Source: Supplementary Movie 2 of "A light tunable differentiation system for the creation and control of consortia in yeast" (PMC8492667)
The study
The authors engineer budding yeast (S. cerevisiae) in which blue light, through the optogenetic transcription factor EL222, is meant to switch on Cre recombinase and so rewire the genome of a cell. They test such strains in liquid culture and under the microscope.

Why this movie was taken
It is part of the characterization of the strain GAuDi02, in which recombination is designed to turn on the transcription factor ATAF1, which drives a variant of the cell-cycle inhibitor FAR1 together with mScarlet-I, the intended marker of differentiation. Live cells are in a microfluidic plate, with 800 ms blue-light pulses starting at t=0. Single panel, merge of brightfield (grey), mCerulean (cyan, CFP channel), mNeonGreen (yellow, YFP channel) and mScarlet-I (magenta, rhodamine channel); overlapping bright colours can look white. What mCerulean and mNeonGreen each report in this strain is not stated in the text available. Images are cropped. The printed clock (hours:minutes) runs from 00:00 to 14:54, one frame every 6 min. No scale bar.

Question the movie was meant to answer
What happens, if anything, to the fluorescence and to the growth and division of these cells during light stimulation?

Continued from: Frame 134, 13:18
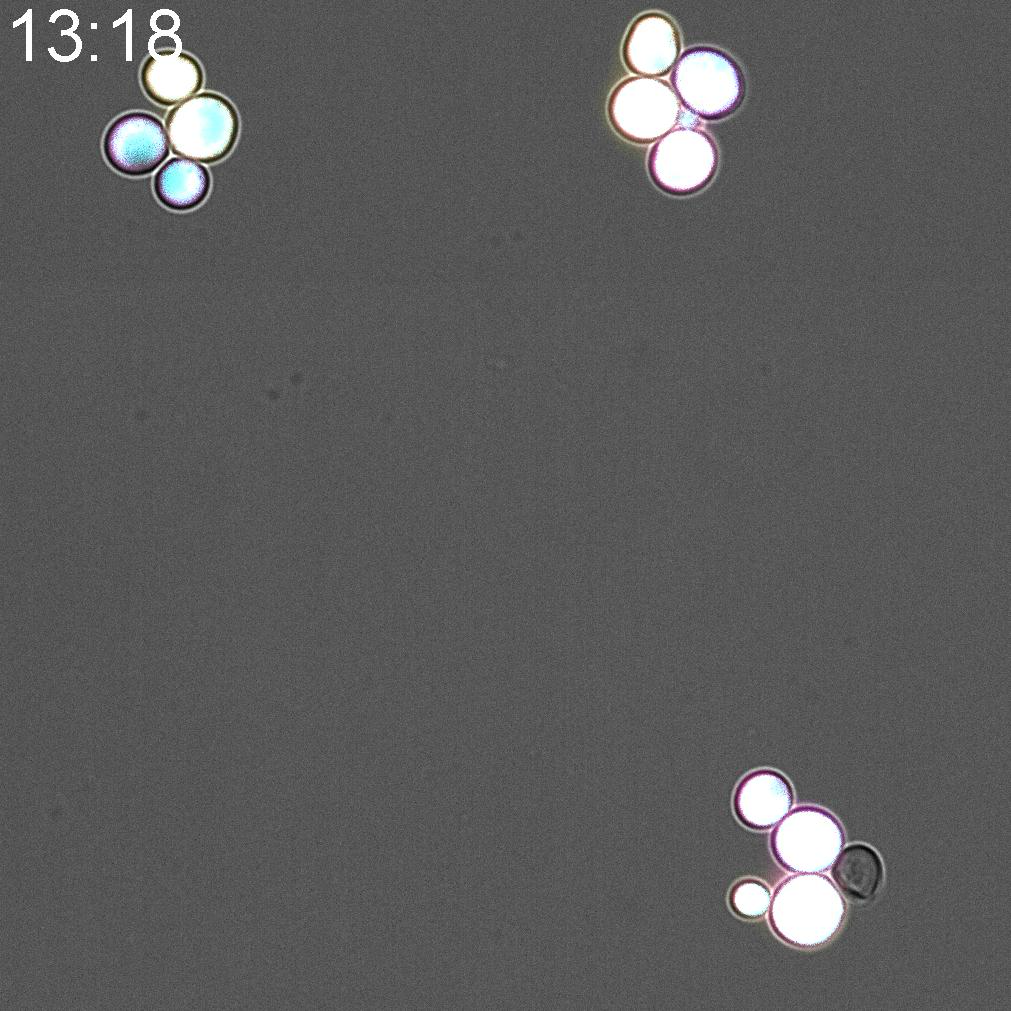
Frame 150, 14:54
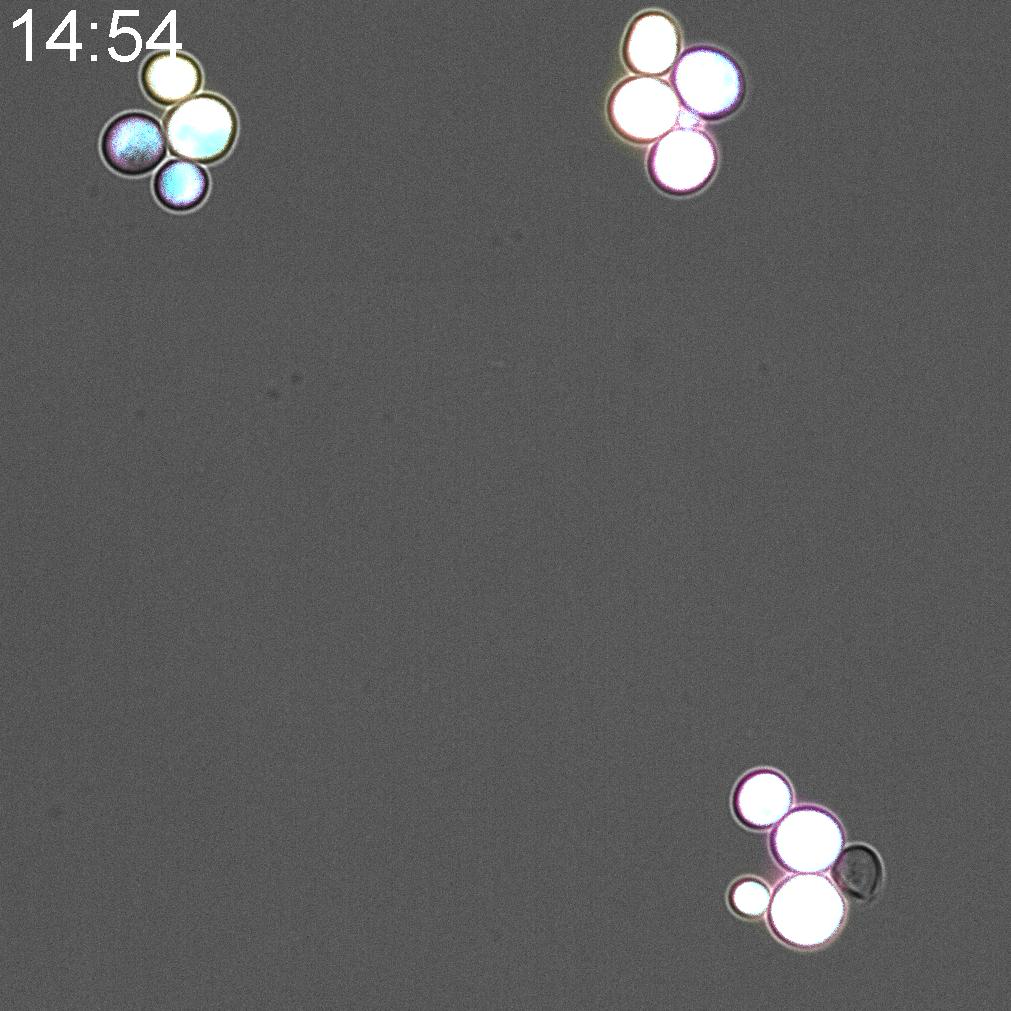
The division arrest holds to the end of the movie, but one differentiated cell is losing its fluorescent protein. In the larger partner of the dim pair the slow decline steepens: a dark patch is visible on one side by about 13:36 and spreads until, at 14:54, the interior is dim and mottled, with mCerulean and mScarlet-I both reduced. Its outline and size barely change, and its smaller partner stays bright, so general photobleaching is unlikely. A swelling vacuole excluding cytosolic protein could explain the patch; the overall dimming suggests that loss now exceeds synthesis, perhaps because the cell is deteriorating. Sudden lysis does not fit so gradual a decline.

Elsewhere, no living cell buds, mScarlet-I rims persist and the egg-shaped cell scarcely lengthens further. Overall, light stimulation is followed by uneven reporter gain and lasting arrest, consistent with FAR1 action. mScarlet-I reaches almost every living cell, faintly in one and unresolved in another. In the study's movie of the original strain, under the same 800 ms pulses, cells recolour but keep dividing until they fill the view, so light or recombination alone is unlikely to be the cause. A burden specific to the GAuDi02 circuit, other than FAR1, is not excluded.

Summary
In GAuDi02, blue light activates EL222, which is designed to induce Cre; recombination should then turn on ATAF1, driving mScarlet-I and a FAR1 variant meant to block Start. At 00:00, living cells carry mNeonGreen without detectable mScarlet-I; only the brightest cells give any signal in the mCerulean channel. Until about 01:54, buds grow, one mother starts a new bud by 01:06, and small cells leave the clusters. A last bud emerges around 01:54 and then stays tiny. By 03:48 cells have enlarged by roughly 25–85% in estimated volume. mNeonGreen falls in three cells, about as fast as growth would dilute it, but rises or persists in others. mScarlet-I appears first in the smallest cell at about 02:18, next in mNeonGreen-rich neighbours and dimmed cells between about 03:30 and 05:42, then builds with mCerulean for hours. The lag fits a relay of transcription, recombination, translation and maturation, and the spread suggests that cells complete it at different times. Growth slows from about 05:42, and no new bud forms after the one at 01:54. By 14:54 most mScarlet-I-positive cells remain bright, but one has dimmed.

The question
The movie answers this largely. Fluorescence clearly changes: mScarlet-I, undetectable at 00:00, is present in almost every living cell by 07:36, and mCerulean also rises. Division then stops: the last bud emerges near 01:54, and the clusters keep the same living cells through 14:54. Cells go on enlarging, strongly until about 05:42 and then ever more slowly, as expected if FAR1 blocks Start without first stopping growth. Light stress alone is an unlikely cause: in the study's movie of the original strain, under the same 800 ms pulses, cells recolour yet keep dividing until they fill the view. FAR1 itself is not isolated. Budding stalls before mScarlet-I is visible in most cells, one cell stays arrested without separable mScarlet-I, the last bud stalls after its mother had passed Start, and no unlit or FAR1-free GAuDi02 is shown. Only twelve fully grown living cells and saturated, overlapping signals also limit quantification.

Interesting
1. mNeonGreen falls early in three cells but persists in others, and both kinds gain mScarlet-I, some bright cells earlier than the dim ones. Recombination might remove its source in some cells, while stable protein, extra gene copies or lost dilution after arrest sustain it elsewhere. The divergence is clear; the cause is uncertain. Separate-channel quantification and single-cell genotyping would test this.

2. One mNeonGreen-rich cell becomes egg-shaped from about 09:48 without a bud neck, and a tiny bud made near 01:54 never matures. The FAR1 variant might permit polarised growth, or buds may be stalled. The shapes are fairly certain, their cause speculative. Imaging Cdc42 activity and septins, with z-stacks and FAR1 mutants, would distinguish these.

3. The larger partner of the dim pair slowly loses mCerulean and mScarlet-I after about 12:00, with a spreading dark patch from about 13:36, while its neighbour stays bright. This could mean deterioration or vacuole expansion. The loss is clear; cell death is unproven. Vacuole and viability dyes, longer imaging, and release from light would test this.

